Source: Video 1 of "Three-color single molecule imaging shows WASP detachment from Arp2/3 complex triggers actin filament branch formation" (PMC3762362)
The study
The authors use three-colour single-molecule TIRF microscopy with purified proteins (no cells) to follow how Arp2/3 complex and the VCA domain of WASP proteins interact with existing (mother) actin filaments, and how this relates in time to growth of new (daughter) filaments.

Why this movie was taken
It shows the basic assay with wild-type diVCA. Pre-formed actin filaments are tethered to a glass slide in a solution of 1 µM actin (10% labelled), 5 nM Arp2/3 and 5 nM diVCA. Single merged panel. Blue: AF488-actin. Red: budding yeast Arp2/3 complex labelled with Dy649 through a SNAP tag. Green: human N-WASP VCA dimerised through a Cy3 crosslinker (diVCA). Red and green images were recorded every 0.05 s, actin images only about every 12 s, so the blue picture updates in steps. Playback is stated as real time; no clock is visible in the frames supplied. Arrowheads added by the authors mark a site of interest. Scale bar 1 µm.

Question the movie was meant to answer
When and where do Arp2/3 and diVCA molecules appear on and leave the filaments, and how does this relate in time to any change in the filaments?

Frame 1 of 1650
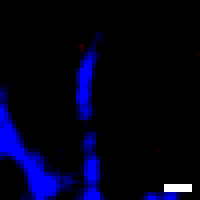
Actin filaments lie tethered to glass in a bath of actin monomers, Arp2/3 complex and dimerised N-WASP VCA, the minimal set of parts for branching. Arp2/3 alone is a poor nucleator. From other work, the V region of VCA binds an actin monomer, while its C and A regions bind Arp2/3 and favour its active shape. A dimer can engage two sites on one complex. Once docked on the side of a mother filament, the activated complex templates a daughter that grows from its barbed end at about 70°. The assay asks when each protein arrives, how long it stays, and which leaves before the daughter appears. At 5 nM, freely diffusing molecules mostly blur, so a lasting spot means a molecule held near the surface.

At the start, the mother filaments are in place: a slender upright one with a dim gap, and brighter actin beside it that is probably several overlapping filaments. With 10% labelled actin, the gap could be sparse labelling or a break between two filaments. One weak Arp2/3 signal sits just beside the upper end of the upright filament, too faint to call bound from one frame. No clear diVCA signal and no obvious branch on this filament are visible, so it serves as the baseline.

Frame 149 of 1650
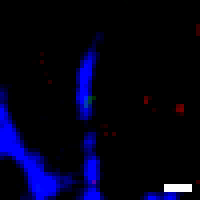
Individual diVCA molecules are now visiting the actin, once together with Arp2/3, without starting anything detectable. One diVCA sits on the lower stretch of the upright filament at about 2.4 s and is gone within 0.15 s. About 3 s later, Arp2/3 and diVCA coincide just below the gap, again only for an instant. Then two diVCA signals appear on and just beside the same stretch, without Arp2/3. By the current frame only a weak trace remains on the upper segment. The lone visits are probably weak filament contacts or chance adsorption nearby, though unlabelled Arp2/3 cannot be excluded; the joint one suggests that the two proteins can arrive bound to each other.

One Arp2/3 flickers at a fixed place away from any visible filament for about 5 s, then disappears, most likely a complex stuck to glass. A diVCA spot also lingers off-filament, so persistence alone does not prove docking. The weak Arp2/3 signal beside the filament's upper end brightened for about 0.3 s, then left. The actin image has not been refreshed over these 7.4 s, so growth cannot yet be judged.

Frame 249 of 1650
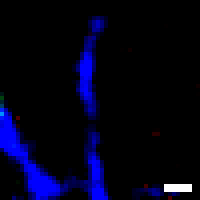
Arp2/3 and diVCA now meet on the mother filament, but they do not stay. Strong signals from both coincide on the side of its upper segment three times, at about 8.0, 8.6 and 10.9 s, all within 0.3 µm of each other and roughly 0.8-1.1 µm above the gap. Each joint visit is gone in images 0.15 s before and after, so it lasted less than about 0.3 s by frame count. Such tight coincidence suggests that diVCA and Arp2/3 bound each other in solution and landed as one assembly. Leaving together suggests failed docking: the assembly probably detached before Arp2/3 was locked onto the filament. Such brevity is not surprising, since in other single-molecule work Arp2/3 without an activator held filament sides for only about 0.4 s on average (PMC6057921). A chance surface contact or bleaching of both dyes is less likely, especially three times on one stretch.

The actin image has refreshed once, and the filament's upper end reaches about 0.5 µm further. This is probably barbed-end elongation, perhaps helped by the loose tip swinging closer to the glass. No daughter is visible at the contact sites, but actin has not been re-imaged since the visits.

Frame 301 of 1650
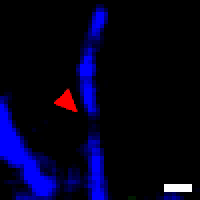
An Arp2/3-diVCA assembly has now delivered a complex that stays on the mother's side. At about 12.65 s, strong Arp2/3 and diVCA signals appear together at the upper edge of the gap, where neither was visible 0.15 s earlier. In the next image, 0.15 s later, diVCA is gone and does not return, while Arp2/3 remains at the same place, with varying brightness, one dark moment and small jitter. So the two arrived together and diVCA left first, almost at once; bleaching of its Cy3 is possible, but other diVCA molecules stay lit for much longer. The site is about 0.6-0.9 µm from the earlier failed visits, so this is a separate landing. Another pair touches the mother 1.3 µm higher and vanishes as a whole, showing that joint loss is the common fate and diVCA leaving alone the exception. Nearly all molecule signal vanishes in this frame as actin refreshes, so the absence of Arp2/3 now does not show release.

Off-filament, Arp2/3 and diVCA coincide on glass for about 0.45 s, supporting assembly in solution. The mother's upper end gained about another 0.4 µm, roughly 13 subunits per second if refreshed 12 s ago. That fits barbed-end growth at 1 µM actin. No daughter is visible at the Arp2/3 site, so diVCA was lost before any daughter could be seen.

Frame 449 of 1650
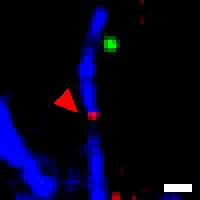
The Arp2/3 complex at the edge of the gap stays docked. It is back after the actin refresh and has now held for almost 10 s by frame count, with varying brightness, small jitter and only momentary dark spells. This confirms that its disappearance in the last frame was not release. Such a stay suggests tight attachment to the mother filament, though glass adsorption beneath it is not excluded. No diVCA settles with it, so holding on does not seem to need the activator. Twice an Arp2/3-diVCA pair lands close by, about 0.4 µm toward the older side and about 0.3 µm toward the growing end, and once diVCA alone lands just to the side. Each is seen for a single instant, and the docked complex is there afterwards, so these are probably separate encounters.

Other arrivals also fail to last. Pairs land below the gap, on the lower stretch and on the upper segment, each gone within 0.15 s. By contrast, a diVCA molecule persists for about 6 s roughly 0.5 µm beside the upper filament, mostly without Arp2/3, probably stuck to glass.

Actin has not been re-imaged, so a short daughter at the docked complex could be present but unseen.

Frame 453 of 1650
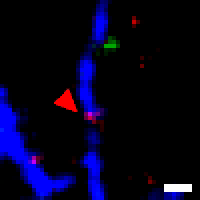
A daughter filament may be starting at the docked Arp2/3 complex. Newly refreshed actin shows a faint stub, roughly 0.3-0.4 µm long, leaving the mother's side there. It tilts toward the mother's growing end, as expected if the complex templates a barbed end at about 70°. That length is roughly 100-150 subunits, or about 10-15 s of growth at 1 µM actin, so nucleation soon after docking is plausible. The stub is near the resolution limit and the mother shifted slightly, so the next actin image must confirm it. The previous actin image showed no stub, and diVCA had already left the complex by then, so at this site diVCA loss came before any visible daughter. Arp2/3 dims, then brightens at its base, still without clear diVCA.

The mother's upper end has grown out of view. A side filament also emerges from the thicker bundle, but hazy actin was already there, so it may have settled toward the glass. Arp2/3 on that bundle is too new to call bound.

Refreshes come only about 7.5 s of frames apart, so if they are really 12 s apart, the true dwell is longer than my frame-count value of about 10 s.

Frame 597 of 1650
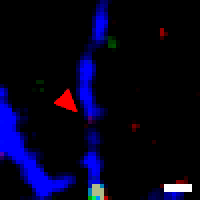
The docked Arp2/3 complex keeps its place at the base of the possible daughter, while new assemblies land on filaments and leave. Its signal goes dark for single instants, recovers each time and is faint again now, so this looks like dye flicker, not release. The dwell is at least about 17 s by frame count.

Arp2/3 and diVCA coincide on the mother's upper segment, below the gap and on the thick bundle, and the visits on the mother are gone within 0.15 s. Another pair sits on the mother's lower stretch now. Three times a pair appears within about 0.3-0.4 µm of the docked complex, just above it or beside it, each seen only momentarily. At that distance the spots overlap, so these are probably second assemblies testing neighbouring sites, though diVCA revisiting the junction is possible. Repeated joint landings on actin strengthen the case for delivery as preformed assemblies, with stable docking the rare step.

An Arp2/3 without diVCA sits off-filament for about 2 s, then leaves, probably on glass. The Arp2/3 seen on the bundle last time left within 1.2 s. The off-filament diVCA persists, as expected if stuck to glass. Actin has not refreshed, so the daughter remains unconfirmed.

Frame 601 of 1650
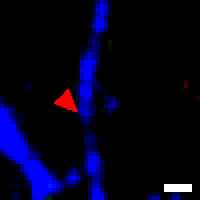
A daughter filament now looks more likely at the docked Arp2/3 complex, though its shaft is not continuous. In the refreshed actin, the short stub has given way to a separate patch about 0.9 µm from the junction, at roughly 60-65° to the mother and toward its growing end. Probably this is a labelled stretch near the daughter's tip, with the part between sparsely labelled or lifted off the glass. Growth at 1 µM actin should add only about 0.3-0.4 µm in 12 s, so the daughter may have been longer than the visible stub, or the patch may be a stray fragment.

The side filament from the bundle reaches about 0.35 µm further, as expected for barbed-end growth, which weakens my idea that it had merely settled. Faint actin bridges the mother's gap, favouring sparse labelling over a break.

Molecule signals are largely lost during this refresh, so the absent Arp2/3 at the junction and the missing lower pair do not show release.

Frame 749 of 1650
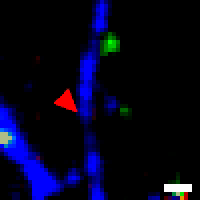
The Arp2/3 complex is still docked at the base of the possible daughter, and diVCA still does not settle with it. Its signal returns at the junction after the actin refresh, recovers fully and fades again now, so the dwell is about 24.5 s by frame count, mostly with dye flicker.

A diVCA without clear extra Arp2/3 does reach the junction, lying within about 0.2-0.3 µm of the docked complex for roughly 0.3 s, and then leaves while Arp2/3 stays. Moments later a strong diVCA signal lands on the mother about 0.6 µm away toward the growing end; whether it is the same molecule is not resolved. So diVCA can touch the junction, but it does not remain there. Several Arp2/3-diVCA pairs also land along the mother, above and below the gap, and leave within about 0.3 s. Weak diVCA spots near the daughter's distal patch shift position, so they are probably passing molecules.

The diVCA stuck off-filament still shines after about 20 s, making bleaching a weaker explanation for its absence at the junction. Arp2/3 and diVCA remain together for more than 4 s near actin at the edge of view, so some assemblies persist, perhaps on glass.

Actin looks unchanged, presumably not re-imaged, so the daughter remains unconfirmed.

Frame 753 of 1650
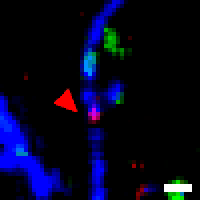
The Arp2/3 complex is now much more convincingly holding a daughter filament on the mother's side. In the refreshed actin, the isolated patch has become longer and brighter, and faint actin links it back to the mother near Arp2/3. Its far end lies about 1.5 µm from the complex, against about 1.0 µm before. That gain is close to the 0.4 µm expected from 12 s of barbed-end growth, the rest probably being movement. It leaves at roughly 60° to the locally bent mother, near the 70° of a branch, so a stray fragment is now less likely.

Arp2/3 shines strongly at the base, after about 25 s by frame count, with no diVCA beside it, as expected if Arp2/3 stays in the branch and diVCA does not. It now overlaps the mother, which moved about 0.3 µm; glass attachment remains possible.

diVCA lands on the mother about 1.8 µm away and near the daughter's outer part, too newly to call bound. The bundle's side filament has swung or lifted back, so my earlier growth reading is less secure.

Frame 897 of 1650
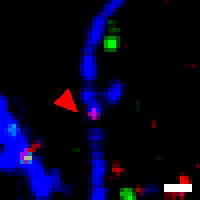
The Arp2/3 complex still anchors the daughter. It shines at the junction through nearly the whole interval, with varying brightness and a few dark moments, each lasting less than about 0.3 s before it returns to the same place. A new complex landing exactly there so quickly is very unlikely at 5 nM, so dye flicker fits better than release and replacement. The dwell would then be about 32 s by frame count.

diVCA still does not settle at the junction, but it does reach it. Twice a bright Arp2/3-diVCA signal overlaps the docked complex, once slightly toward the mother's older side and once almost centred on it, and both times diVCA is gone 0.15 s later while Arp2/3 remains. The Arp2/3 signal is unusually strong at those moments, so a second assembly probably landed beside the docked complex, though diVCA rebinding it is possible. Other pairs touch the mother and the daughter side as briefly. The diVCA on the mother's upper part and the one on the daughter's outer part are soon gone, like brief contacts with filament sides. The glass-bound diVCA also goes dark once and recovers, so one missing signal does not prove departure.

An Arp2/3-diVCA pair has just appeared on the bundle, too newly to call docked. Actin looks unchanged and was probably not re-imaged, so daughter growth cannot be judged.

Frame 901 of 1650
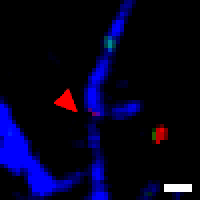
The daughter behaves like a filament hinged at the docked Arp2/3 complex. In the refreshed actin, its bright outer part has swung about 1 µm toward the mother's older side, pivoting at the junction, where Arp2/3 still shows dimly. A fragment stuck to glass would not move like this, so a real branch is more likely, though the inner shaft stays faint. The far end lies about 1.7 µm from Arp2/3, against 1.5 µm before. That fits slow growth, but bending or lifting could hide or mimic a 0.2 µm change. The angle is now roughly 75-90° to the bent mother, still compatible with a flexing branch.

The mother's upper part has also swung, over the diVCA stuck to glass. Their overlap is therefore not a new binding event.

The bundle's side filament reappears longer, reaching close to the mother, so growth looks likelier again, with earlier shortening probably lifting. A new Arp2/3–diVCA pair lies off-filament, probably touching glass.

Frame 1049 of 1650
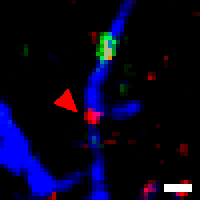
The Arp2/3 complex still marks the hinge between mother and daughter, now after about 40 s by frame count. Its signal dims and momentarily vanishes several times, yet recovers at the same junction each time, which again fits dye flicker better than release and exact replacement.

diVCA approaches this branch repeatedly but does not stay. Lone molecules land about 0.4-0.7 µm from Arp2/3, beside the daughter's faint inner shaft, and leave at once. A pair overlaps the junction early in the interval. About 1.2 s before this frame a bright diVCA appears beside the inner shaft, and over the next 0.3 s diVCA lies over the docked Arp2/3, whose signal becomes about the strongest of the interval; then only a dim Arp2/3 is left. Probably a second Arp2/3-diVCA assembly landed at the branch point and left within about half a second, though brief rebinding of diVCA to the docked complex cannot be excluded.

On the mother's upper part, Arp2/3 coincides with the long-lived diVCA, as it briefly did about 4 s earlier, and the diVCA signal becomes brighter and longer. Perhaps another assembly landed there, or Arp2/3 joined the resident diVCA; it is too new to call docked. The off-filament pair goes dark, returns mainly as diVCA, and is lost within 2.5 s, by release or bleaching.

Actin was apparently not re-imaged, so daughter growth cannot be judged.

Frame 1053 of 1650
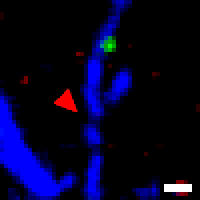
The daughter has swung back toward the mother's growing end, still hinged where Arp2/3 was docked. In the refreshed actin, its bright outer part leaves at about 50° to the locally bent mother, after 75-90° last time, and faint actin now runs inward almost to the mother. This second swing about one anchor, in the opposite direction, is strong evidence for a flexible branch rather than debris on glass. Its far end lies about 1.9-2.1 µm from the junction, against 1.7 µm. That fits continued barbed-end growth, though changing tilt could contribute.

Arp2/3 leaves at most a trace at the junction, but nearly all its signal is lost in this refresh, so release cannot be inferred. The long-lived diVCA stays in place while the mother's upper part shifts across it, which supports attachment to glass. Its Arp2/3 companion shrinks to a trace, then vanishes; departure is possible, but the refresh hides it.

The bundle's side filament looks shorter again, probably because its tip lifted. The mother's gap now contains clearer actin, further favouring a continuous filament.

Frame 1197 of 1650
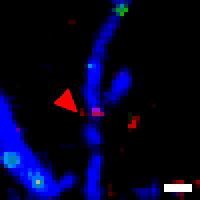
The branch keeps its Arp2/3 complex, while diVCA continues to visit filaments without settling at the junction. Arp2/3 returns there after the actin refresh, which confirms that its loss last time was not release. It then goes dark only for single instants, as dye flicker would predict. Its dwell is now about 47 s by frame count. An Arp2/3-diVCA pair lands once about 0.4 µm from it on the mother's older side, so close that the signals overlap, and is gone 0.15 s later, leaving the docked complex in place.

diVCA touches the daughter's outer end more than once, usually without clear Arp2/3 and only for an instant. It may have touched the filament side or the growing barbed end; such short visits cannot separate these. Arp2/3-diVCA pairs also land on the mother above and below the junction and leave as fast. New diVCA signals, one with weak Arp2/3, now sit on the bundle.

The long-lived glass-bound diVCA disappears about 1 s after the last frame, after some 37 s in one place, and stays absent for about 6 s, so it probably bleached or detached. Actin was apparently not re-imaged, leaving daughter growth unjudged.

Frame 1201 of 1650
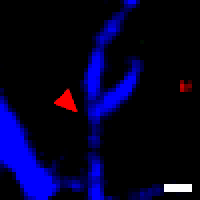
The daughter filament now shows as a continuous branch, joined to the mother where Arp2/3 was docked. In the refreshed actin, its formerly faint inner shaft is bright nearly to the junction, so that stretch had probably been lifted off the glass into weaker illumination; my alternative of sparse labelling looks less likely. The shaft leaves at roughly 55-60° to the mother and then curves toward the mother's growing end, as a flexible filament held at its base could do. Its far end lies about 2.5-2.6 µm from the junction, against about 2.0 µm, a little more than the 0.4 µm expected from 12 s of barbed-end growth, with some of the gain perhaps due to flattening.

Arp2/3 is absent from the junction, but the refresh removes nearly all molecule signal, so this does not show release. The loss of diVCA from the bundle is equally uninformative. The bundle's side filament again reaches almost to the mother, consistent with a tip that grows but intermittently lifts.

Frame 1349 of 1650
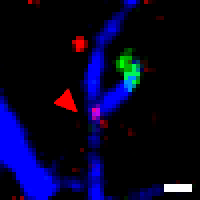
The branch keeps its Arp2/3 complex while diVCA tests other sites for longer than before. Arp2/3 returns at the junction after the actin refresh and stays there apart from brief dark moments, bringing its dwell to about 54 s by frame count. diVCA reaches the junction itself three times, twice within a joint signal and once as a bright diVCA about 0.3 µm away without extra Arp2/3. Each visit is over within 0.15 s, so none settles.

An Arp2/3-diVCA pair sits on the mother about 1.3 µm from the junction toward the older side, in three spells at one spot over about 4.7 s. Between spells both signals vanish together for about 0.75 s and return together, then are gone for good. Two different dyes would hardly blink in step, so either this weakly lit part of the mother lifted away from the glass with its cargo, or assemblies landed there repeatedly. If it is one assembly, it held far longer than the other joint visits and may have been partly docked, yet it let go without a visible daughter.

Near the daughter's outer end, diVCA stays for at least 5 s with at most a passing Arp2/3 trace, joined by a second diVCA signal beside it in the last second. They may hold the filament side, the barbed end through the V region, or glass beneath. Actin apparently was not re-imaged.

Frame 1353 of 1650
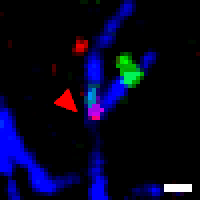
The daughter keeps lengthening from its Arp2/3-anchored base. In the refreshed actin its shaft runs nearly straight out, and its end lies about 3.1 µm from the junction, against about 2.5-2.6 µm at the last refresh. That is close to the 0.4 µm expected from 12 s of barbed-end growth, with straightening perhaps adding some. It leaves at about 45°, lower than 70° but plausible for a flexing branch seen in projection. Arp2/3 drops to a trace as actin refreshes, then shines again at the junction within 0.15 s, showing directly that such losses are not release.

diVCA lands on the mother about 0.6 µm from Arp2/3, probably a separate side contact. The lingering diVCA near the daughter looks like two molecules. One now lies clear of the shaft, suggesting glass attachment, while the other still overlaps it. Since the growing end reaches beyond both, holding the barbed end looks unlikely.

The thick bundle has opened into separate strands, supporting overlapping filaments.

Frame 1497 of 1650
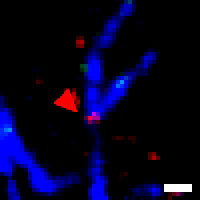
The branch keeps its Arp2/3 complex even when diVCA reaches the junction. Twice, about 1.2 and 3.2 s after the last frame, a strong diVCA signal lies within 0.2 µm of the docked Arp2/3; 0.15 s later only Arp2/3 remains. Arp2/3 is much brighter than usual at both moments, so a second Arp2/3-diVCA assembly probably landed on top of the branch point, though rebinding of diVCA to the docked complex is possible. The diVCA seen nearby on the mother had already left, so neither visit was that molecule sliding along. Either way, losing diVCA leaves the branch anchored. Arp2/3 then weakens but stays visible, with a dwell of about 62 s by frame count.

Arp2/3-diVCA pairs also land on the mother's upper part and on the daughter, about 1.3 µm from the junction and further out, each gone within 0.15 s. So the daughter's side probably recruits assemblies as the mother's does, without stable docking here. The two lingering diVCA beside the daughter disappear one after the other, the first within 1.7 s and the second within 3.6 s, by release or bleaching.

Actin was apparently not re-imaged, so growth cannot be judged.

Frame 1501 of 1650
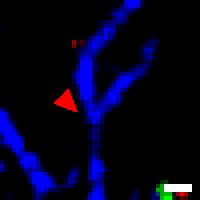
The daughter is still growing from its barbed end while the branch flexes at its base. In the refreshed actin, its end lies about 3.2-3.3 µm from the junction, against about 3.1 µm at the last refresh. That gain is smaller than before, but the outer part now bends toward the mother's growing end and is faint, so bending or lifting may hide some length. Since the end was about 1.5-1.6 µm away, five refreshes have added about 1.7 µm. At 12 s each, that is roughly 10-11 subunits per second, as expected for a free barbed end in 1 µM actin. The mother bows away above the junction, opening the local angle to about 60-65°, so the earlier 45° was probably flexing.

Arp2/3 is not detectable at the junction, and diVCA has gone from the daughter and mother, but the refresh makes both losses uninformative. An off-filament Arp2/3 stays put, dimmer, while the mother swings up beside it, so it is probably stuck to glass. A bright diVCA near actin at the edge of view is too new to call bound.

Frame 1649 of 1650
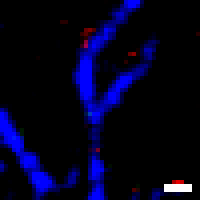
The Arp2/3 signal at the branch junction disappears for good, after about 66 s by frame count. It flickers as before until about 3.7 s before the end, then is missing from every image, whereas no earlier dark spell exceeded about 0.3 s. Arp2/3 stuck on glass beside the mother still shines during most of this time, so imaging has not failed and ordinary flicker is unlikely. Bleaching seems most likely, but release or debranching remains possible. Actin was apparently not re-imaged, so the daughter's survival cannot be judged.

In the last bright image, an Arp2/3-diVCA signal overlaps the junction, slightly toward the mother's older side. Arp2/3 had shone there alone 0.15 s earlier, and all signal is gone 0.15 s later. This is probably a second assembly landing at the branch; the coincidence with the loss is suggestive, but earlier visits of this kind left the docked Arp2/3 in place. About 3 s later a diVCA without Arp2/3 touches the junction for an instant.

Beside the daughter, a diVCA lingers for almost 2 s, joined on and off by Arp2/3 in its second half, while two pairs touch the daughter's shaft for about 0.3 s or less. Other diVCA, some with Arp2/3, visits the mother without staying. Overall, assemblies arrive often, but only one visibly led to a branch.

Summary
Arp2/3 complex and diVCA land together on a mother filament, diVCA leaves at once, Arp2/3 stays, and a daughter then grows from it by its barbed end. Times here are by frame count. They are probably about 1.6-fold short, because actin refreshes every 7.5 s of frames rather than the stated 12 s.

Until about 12.5 s, diVCA, alone or with Arp2/3 (at 5.4, 8.0, 8.6 and 10.9 s), touched the mother without effect. At 12.65 s a pair landed at the edge of the gap; 0.15 s later diVCA was gone and Arp2/3 remained. A stub appeared there at 22.6 s, a stronger candidate at 37.6 s and a continuous branch at 60 s. The daughter reached about 3.3 µm at 75 s. If refreshes are 12 s apart, it grew by roughly 11-13 subunits per second, as expected for a barbed end in 1 µM actin.

Arp2/3 flickered but stayed about 66 s, then disappeared, probably by bleaching. Many other pairs landed and left, nearly all within 0.3 s.

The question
At the one productive site the movie answers it. Arp2/3 and diVCA appeared in the same image (frame 253), neither visible 0.15 s before, which suggests a preformed assembly. diVCA had left by the next image (frame 256). The actin image at frame 301 still showed no daughter, the stub came at frame 453, and Arp2/3 stayed at its base while the daughter grew (frames 753-1501). So the order was joint arrival, diVCA loss, visible daughter. Most other assemblies left whole without docking (frames 160, 172, 217, 268); in other work Arp2/3 without an activator also held filament sides for only about 0.4 s (PMC6057921).

Limits remain. Actin refreshes are too sparse to time nucleation: extending the daughter's growth backward puts its start near the landing, but only within several seconds. diVCA loss could in principle be Cy3 bleaching, although other diVCA molecules shone for seconds to tens of seconds. One branch cannot give a success rate or show that diVCA must leave.

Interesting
1. diVCA came within about 0.3 µm of the occupied junction roughly a dozen times, nearly always for an instant, and Arp2/3 stayed until the last of these joint visits (frame 1576), after which its signal vanished. Arp2/3 was usually much brighter during these visits, so most were probably second assemblies, not diVCA rebinding. Landings near the junction were about twice as frequent as on most of the mother, so the branch point may attract them. VCA does speed debranching, but with a half-effect near 0.8 µM for N-WASP (PMC10152144), far above 5 nM. Confidence is low. Counting landings on many preformed branches, with dissociation scored in actin, would test this.

2. The daughter swung both ways about its base, with apparent angles from about 45° to 90° (frames 901, 1053, 1353). The swinging is clear, but whether the Arp2/3 joint or the filaments bend is not, since we see a projection. Measuring angle fluctuations of short, stiffened branches in three dimensions would separate these.

3. One Arp2/3-diVCA pair sat at a spot on the mother for about 4.7 s (frames 1249-1342), both signals vanishing and returning together twice. If it is one assembly, it kept its diVCA and made no visible daughter, the reverse of the productive site, where diVCA left at once. Retained diVCA may block nucleation, but one case cannot show it, and repeated landings are possible. Dwell-time statistics with slower-releasing VCA, on firmly tethered mothers, would test it.

